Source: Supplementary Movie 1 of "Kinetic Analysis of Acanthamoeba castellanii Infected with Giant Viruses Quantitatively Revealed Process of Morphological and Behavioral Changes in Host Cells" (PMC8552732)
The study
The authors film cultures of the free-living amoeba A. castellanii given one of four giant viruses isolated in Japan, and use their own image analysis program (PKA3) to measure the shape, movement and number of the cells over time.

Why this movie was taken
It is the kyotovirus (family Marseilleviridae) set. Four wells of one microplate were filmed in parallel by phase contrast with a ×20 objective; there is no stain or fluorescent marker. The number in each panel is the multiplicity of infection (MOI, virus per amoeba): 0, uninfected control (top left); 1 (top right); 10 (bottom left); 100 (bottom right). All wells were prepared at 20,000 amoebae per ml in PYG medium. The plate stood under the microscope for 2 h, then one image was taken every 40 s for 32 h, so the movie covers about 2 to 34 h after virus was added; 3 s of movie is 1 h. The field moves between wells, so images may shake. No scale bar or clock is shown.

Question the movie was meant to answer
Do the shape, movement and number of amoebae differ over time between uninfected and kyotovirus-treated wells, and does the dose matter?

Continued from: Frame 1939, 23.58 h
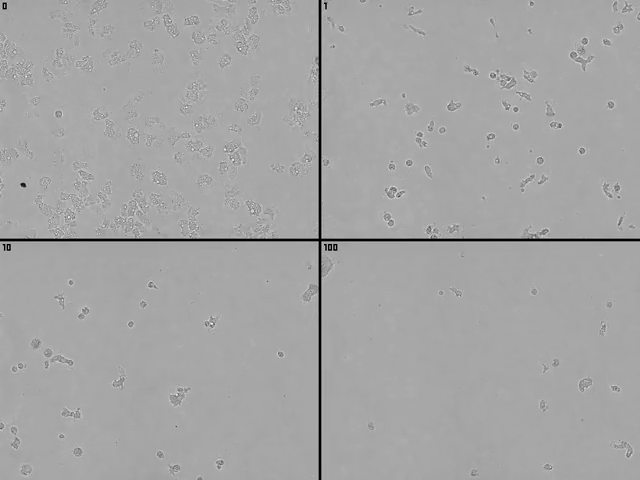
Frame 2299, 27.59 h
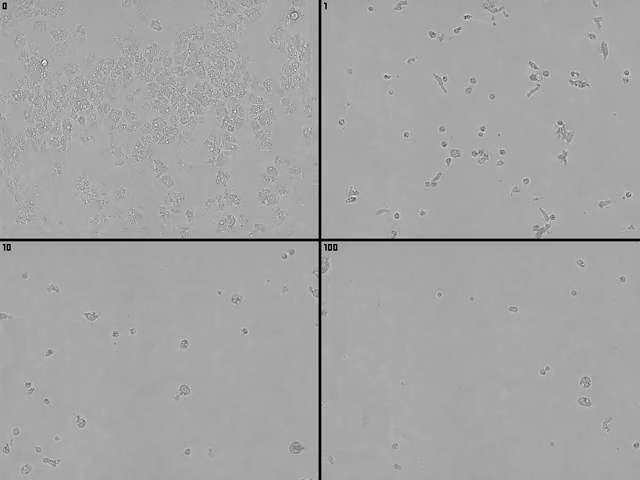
The uninfected amoebae now cover close to half their field, while none of the treated wells shows a comparable rise. Control cover stayed near 30% until about 26 h, then climbed to roughly 45% by 27.5 h. Fission alone is unlikely to be that fast, so trophozoites probably also crawled in, adding to growth over the preceding hours. They remain broad, flat and granular even when touching, so crowding itself does not produce the small round form. Two bright, round control cells may be cysts or poorly attached cells.

At MOI 1 numbers stayed broadly level. Lobed and elongated amoebae still gathered and dispersed among round ones, as near 26.3 h, so impaired spreading remains partial. At MOI 10 lobed crawlers have become scarcer, and the large vacuolated cell is compact with a short protrusion.

At MOI 100 lobed amoebae crawled up to the large stationary cell from about 24.2 h and pressed against it. It was smooth and round by about 26 h, and the vacuolated body now lying beside it is most likely one of these visitors rather than a daughter. Infection blocking growth and spreading fits, though no lysis is evident and earlier rounding reversed.

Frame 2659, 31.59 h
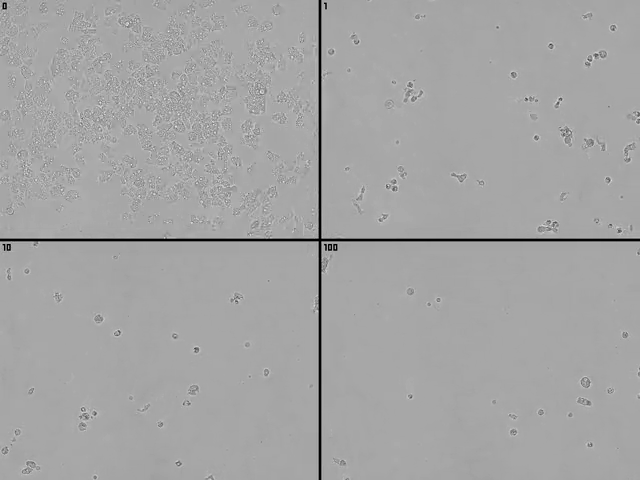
The growth difference has widened: the uninfected amoebae now cover more than half their field, while none of the treated fields comes near it. Control trophozoites opened gaps by about 28.3 h and closed them again by about 30.9 h while staying broad and granular, so their crawling keeps redistributing the layer, with division probably sustaining it.

At MOI 100 the large stationary cell stayed round in its place, unlike its earlier brief smoothings, which suggests a lasting loss of protrusion. The body beside it elongated into a rod by about 30.3 h yet hardly moved away. The number in view stayed nearly level as small round cells slid through. One small round cell barely moved for four hours, so some of them keep a grip.

At MOI 10 the large vacuolated amoeba never left its place: it spread into an angular form by 28.4 h, then drew in and was round by about 31 h. A different large, dark, round body drifted through and out of view by 28.9 h. An elongated amoeba held its spot for hours, then rounded by 31.6 h.

At MOI 1 more amoebae are round and clumped, though a few branched ones persist. A pale disc with an inner ring, wider than its compact neighbours, drifted in near 29.4 h and slid across the field. It could be a swollen, leaky dead cell or a flattened living one. No cell was seen to burst, so persistent infection without prompt lysis, or encystment, could explain the rest.

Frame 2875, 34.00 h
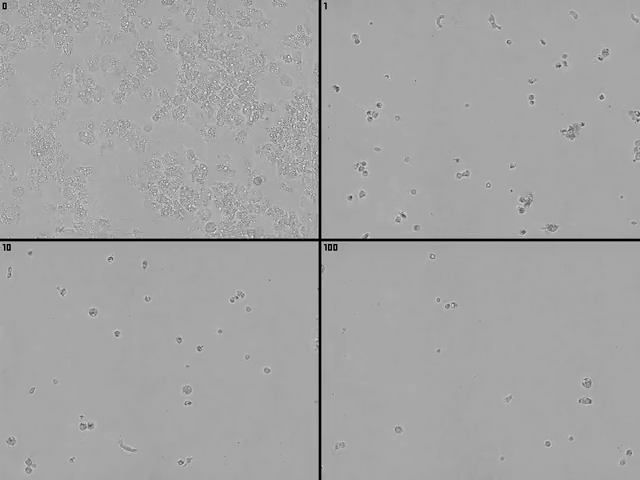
The growth and spreading difference lasts to the end. Control amoebae opened a wide gap by 32.4 h, then repopulated it, mainly from one side, by 33.2 h while staying broad and granular, so the uninfected population is both dense and motile.

Treated wells stay sparse and mostly round. At MOI 100 several round cells slid steadily downstream, while a small one and the large vacuolated cell stayed put. A pair carried in slid alongside that small cell and kept moving past it, so grip differs between neighbours. The rod beside the large cell still flexes without leaving.

At MOI 10, by contrast, most round cells barely moved in over two hours, so rounding there no longer means drifting; better adhesion or a weaker current would explain it. A long, thin amoeba appeared there after 33.6 h, showing that some cytoskeletal activity survives. MOI 1 holds clumps and a few elongated cells; its pale disc slid out of view still whole near 32 h.

Lower dose probably delayed rounding, and no dose matched the control's rise. No bursting is evident, and encystment remains possible.

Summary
Acanthamoeba trophozoites crawl by coupling actin protrusion to adhesion, and multiply by fission; in other work a marseillevirus makes them retract acanthopodia, depolymerise actin and round up (PMC9769910). At 2 h, most amoebae in every well were attached and irregular. Control and MOI 1 cells rose in number until about 10 h, while MOI 10 and 100 stayed nearly level. At MOI 100, spreading began to fail by about 10–12 h, and by 13 h many round cells slid passively while a few neighbours still crawled. MOI 10 stayed mixed, with lobed crawlers scarcer by 27.6 h. At MOI 1 a few cells rounded from about 18 h and many from about 20.6 h; several slid near 23.5 h, but most later moved little. Control amoebae stayed broad, granular and motile and filled from about 30% of the field at 26 h to about 60% after 30.5 h, through growth and migration together, with a transient gap at 32.4 h. Treated cells were mostly round by 34 h, and none was seen to burst. Virus disabling the cytoskeleton and blocking division would explain this; encystment or stress remains possible.

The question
Largely answered for shape and number. At 34.00 h control amoebae are dense and spread, while treated ones are few and mostly small and round. Movement differs less cleanly, because round cells drift and some treated amoebae still crawl; in an earlier study by tracking, kyotovirus shortened the average step by about 12 h and cell number stopped rising then (PMC6988830). Dose matters for timing and for growth. Typical cell area had fallen to roughly 60% of its early value at MOI 100 by 12–14 h, but at MOI 10 and MOI 1 only after about 18 and 26 h. MOI 1 reached about 1.7 times its early number by 10 h, then levelled off and slipped back; MOI 10 rose only slightly by the end and MOI 100 not at all. A sparse start does not by itself explain that: an almost equally sparse MOI 100 well in another virus set of this study doubled before its cells rounded. One field per dose, migration and drift still limit the comparison.

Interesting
1. Amoebae at MOI 100 responded unequally: near 16.4 h one crawled upstream while round neighbours slid past, and a rod still flexed at 34 h. Some cells may escape or resist productive infection. The contrast is clear, its cause a guess; a viral-gene reporter or FISH combined with tracking would test it.

2. Round cells lost grip without bursting, though some held their place beside drifting neighbours. Adhesion may fail separately from protrusion, and drift would inflate speed measurements. I am fairly confident of drift, less of the cause; controlled flow, fixed beads and adhesion staining would help. A pale, ringed disc at MOI 1 after 29.4 h may be a dead cell, which a dye-exclusion test could settle.

3. Round amoebae at MOI 1 ended partly in clumps (34.00 h). Lineage B marseilleviruses make infected cells bunch, but kyotovirus belongs to lineage A and did not (PMC6543897, PMC7966940), so simple contact between poorly motile cells is likelier than a virus-driven change in stickiness. Confidence is moderate, since controls aggregate too; mixing labelled infected and uninfected cells at equal density, with cyst-wall staining, would test it.

